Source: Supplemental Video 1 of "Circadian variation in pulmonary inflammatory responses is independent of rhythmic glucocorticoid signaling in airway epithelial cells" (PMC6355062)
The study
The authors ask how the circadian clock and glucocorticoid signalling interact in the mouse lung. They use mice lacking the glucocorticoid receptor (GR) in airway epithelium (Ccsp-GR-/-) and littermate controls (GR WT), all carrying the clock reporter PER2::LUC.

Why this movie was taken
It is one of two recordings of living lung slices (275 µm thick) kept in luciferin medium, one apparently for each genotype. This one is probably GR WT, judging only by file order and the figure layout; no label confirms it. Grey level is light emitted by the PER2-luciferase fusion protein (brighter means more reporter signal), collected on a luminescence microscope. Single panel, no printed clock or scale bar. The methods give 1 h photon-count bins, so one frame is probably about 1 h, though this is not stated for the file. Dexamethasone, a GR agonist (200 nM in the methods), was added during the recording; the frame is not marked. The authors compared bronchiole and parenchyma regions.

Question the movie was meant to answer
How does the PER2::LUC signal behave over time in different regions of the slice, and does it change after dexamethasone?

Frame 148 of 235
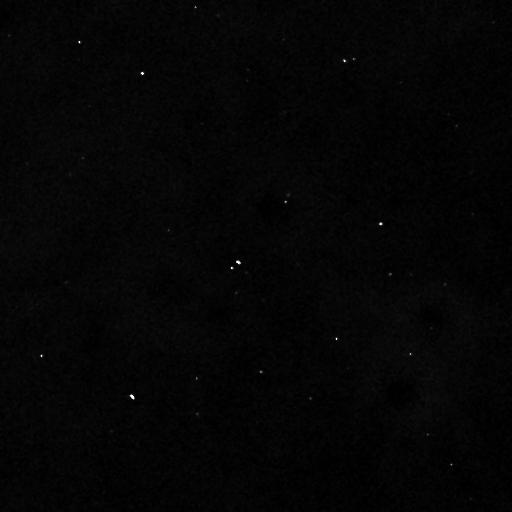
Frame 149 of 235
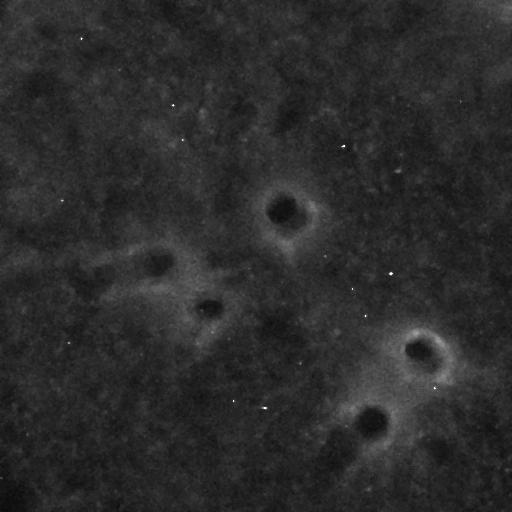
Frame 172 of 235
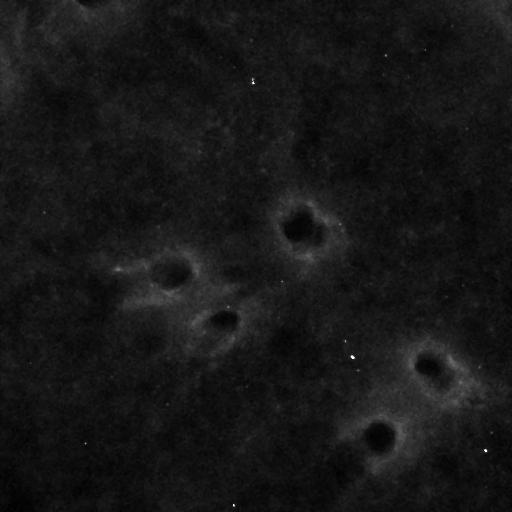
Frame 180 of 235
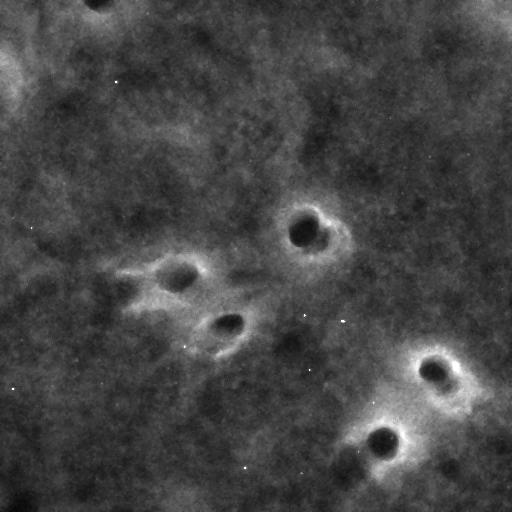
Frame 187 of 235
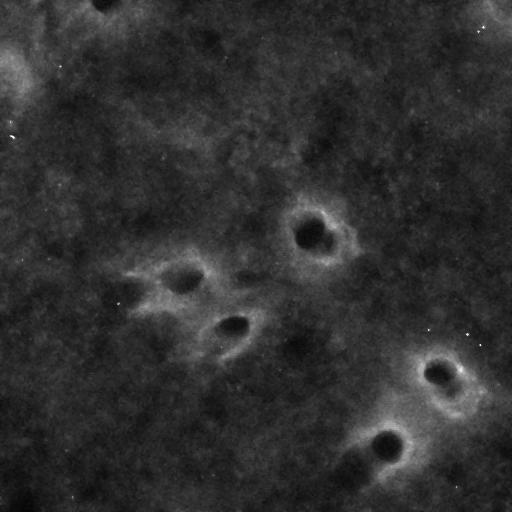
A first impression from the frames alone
The first light after handling is too high for the trough predicted by the old rhythm. Seen: at 149 both compartments are already much brighter than at the next low near 170, yet the crest near 181 is only modestly below the one near 158. The notes' extrapolation puts an airway low near 149 and a parenchymal low shortly after. Inference: gradual luciferin loss alone would struggle to halve the trough while sparing the next crest. Either the clocks were not at their trough at 149, or PER2::LUC was induced during an unrecorded gap, or a brief luciferin or exposure transient lifted the first frames. This weakens the reading that the old rhythm simply became visible again.

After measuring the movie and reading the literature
Restart begins mid-cycle because the old rhythm had faded
When light returns in this lung slice it starts near the average of the coming daily cycle rather than at its low, as expected if the tissue's summed rhythm had faded and was restarted, and the quiet parts of a second slice that never lost its light do the same.

Three things cannot be tested here: what was added, whether time is missing between frames 148 and 149, and what single cells did. There is no vehicle movie. Cause and mechanism below are therefore inference.

The observation holds. When light returns at 149, parenchyma reads 41.6 grey, 2.5 times the next low, while the two following crests are 81 and 63; all 4 airway rings show 1.9-2.3 times. Cosmic-ray rate and noise at matched brightness do not change across the step, so a gain or exposure change is unlikely. Later parenchymal troughs do not fall, so steady luciferin loss does not explain the deeper second low.

The puzzle goes if 149 is not a trough. Over 49 tiles, first light is 0.93 of the mean of the next full cycle (range 0.75-1.07), where a tissue without a common phase should sit when a shared cycle starts. The second movie is the useful comparison, because its light never crashed. There first light after handling is 0.99 of the cycle mean (49 tiles), the handling step is about 3%, and the peak follows in 10 frames against 9. Its 14 quietest tiles all start at 0.37-0.45 of the new cycle, whereas the still-cycling airway wall starts lower (0.23 raw, 0.05-0.18 after subtraction).

Some measurements do not fit perfectly. In the first movie 42 of 49 tiles start below the cycle mean and the airway rings reach only 0.78-0.84, so luciferin entry or some remaining rhythm may depress the first frames. Start height there does not track residual rhythm. Low luciferin may also have exaggerated the flattening before 149 (PMC5117186).

The reader was right that gradual luciferin loss is insufficient and that simple unmasking is weakened. The first listed option, clocks not at their trough, is best supported, in the sense that little common trough remained. The claimed old low near 149 is soft: fits place it at 143-155, and parenchymal phase happens to match the new peak. Induction in a gap is not needed, and a transient lifting frame 149 is contradicted by the steady climb.

The paper says Dex was given once slices were nonrhythmic and reset them, so this is essentially the authors' explanation. Its Fig. 3C hides the raw level: a 24-h moving average turns the light step into a deep artificial dip, which I reproduced. Restart of damped PER2::LUC lung slices by one stimulus is already described, with heat (PMC10192398), and handling itself can shift clocks in heart (PMC3479129). What is left is a caution about the figure, not new biology.

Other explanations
1. OLD RHYTHM UNMASKED BY LUCIFERIN (about 0.12). For: extrapolated next peak 155-168 by region, and parenchyma 157-159 against the observed 158, so phase does not exclude it; airway rings start below the cycle mean; low luciferin lowers PER2::LUC amplitude in lung fibroblasts (PMC5117186). Against: residual amplitude of a few percent becomes a parenchymal peak/trough ratio near 5; predicted trough is at 143-155, yet light is about twice the later troughs; movie 2, without luciferin loss, starts its quiet tissue at the same place. The reader's 'old low near 149' is soft: fits differ by about 10 frames.
2. PER2::LUC INDUCED IN AN UNRECORDED GAP as the cause of the start height (about 0.08). For: acute Per2 induction by glucocorticoid is established. Against: movie 2 starts at its pre-handling level within about 3%, so prior induction is unnecessary; first light is at or below, not above, the cycle mean. Acute drive of the subsequent rise is compatible with the favoured view.
3. BRIEF LUCIFERIN, TEMPERATURE OR EXPOSURE TRANSIENT LIFTING THE FIRST FRAMES (about 0.05). Against: monotonic rise in every region, unchanged cosmic-ray rate and noise. An early shoulder (one ring: 14.5, 7.6, 6.1, 7.8, 11.3 grey per frame) suggests a small substrate component, which lowers rather than lifts frame 149.

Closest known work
NEAREST: PMC10192398 (opened), singularity response in mouse cells and PER2::LUC slices including lung. Same: damped rhythms, treated as desynchronised cells, are restarted by one stimulus at a set phase; DEX tested in PER2::LUC fibroblasts. Differs: lung slices got heat, not DEX; passages read do not discuss first-light height.
PMC5117186 (opened): luciferin level changes amplitude and phase of PER2::LUC in lung fibroblasts. Same: supports the luciferin caveat. Differs: no drug restart.
PMC3479129 (opened): atrium shifts phase with medium handling as well as DEX, and DEX raises amplitude. Differs: heart, cycling tissue.
PMC6355062, the source (opened): same experiment, detrended.
LEFT AS NEW: only the raw-level bookkeeping of these two movies and the smoothing dip in Fig. 3C; no new biology.

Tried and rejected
Gain or exposure change: not supported. Duplicate frames: none. Back-extrapolating the new rhythm: model-dependent (parenchyma 24-29 predicted against 41.6; one ring 57-67 against 64.3; fitted baseline above the observed start in 5 of 5 regions), not used as proof. Old-phase extrapolation: trough 143-155, cannot decide. Residual peaks in 70-148: about 0.05 log units in parenchyma, irregular after about 106. Correlation of start height with residual rhythm in movie 1: none. Corrected from my first draft: the movie 2 handling step is a median of 3% over registered tiles, not under 1%; the wall's low start depends on how parenchyma is subtracted. Fixed-mask airway trace in movie 2 gave a false drop from the dish shift.

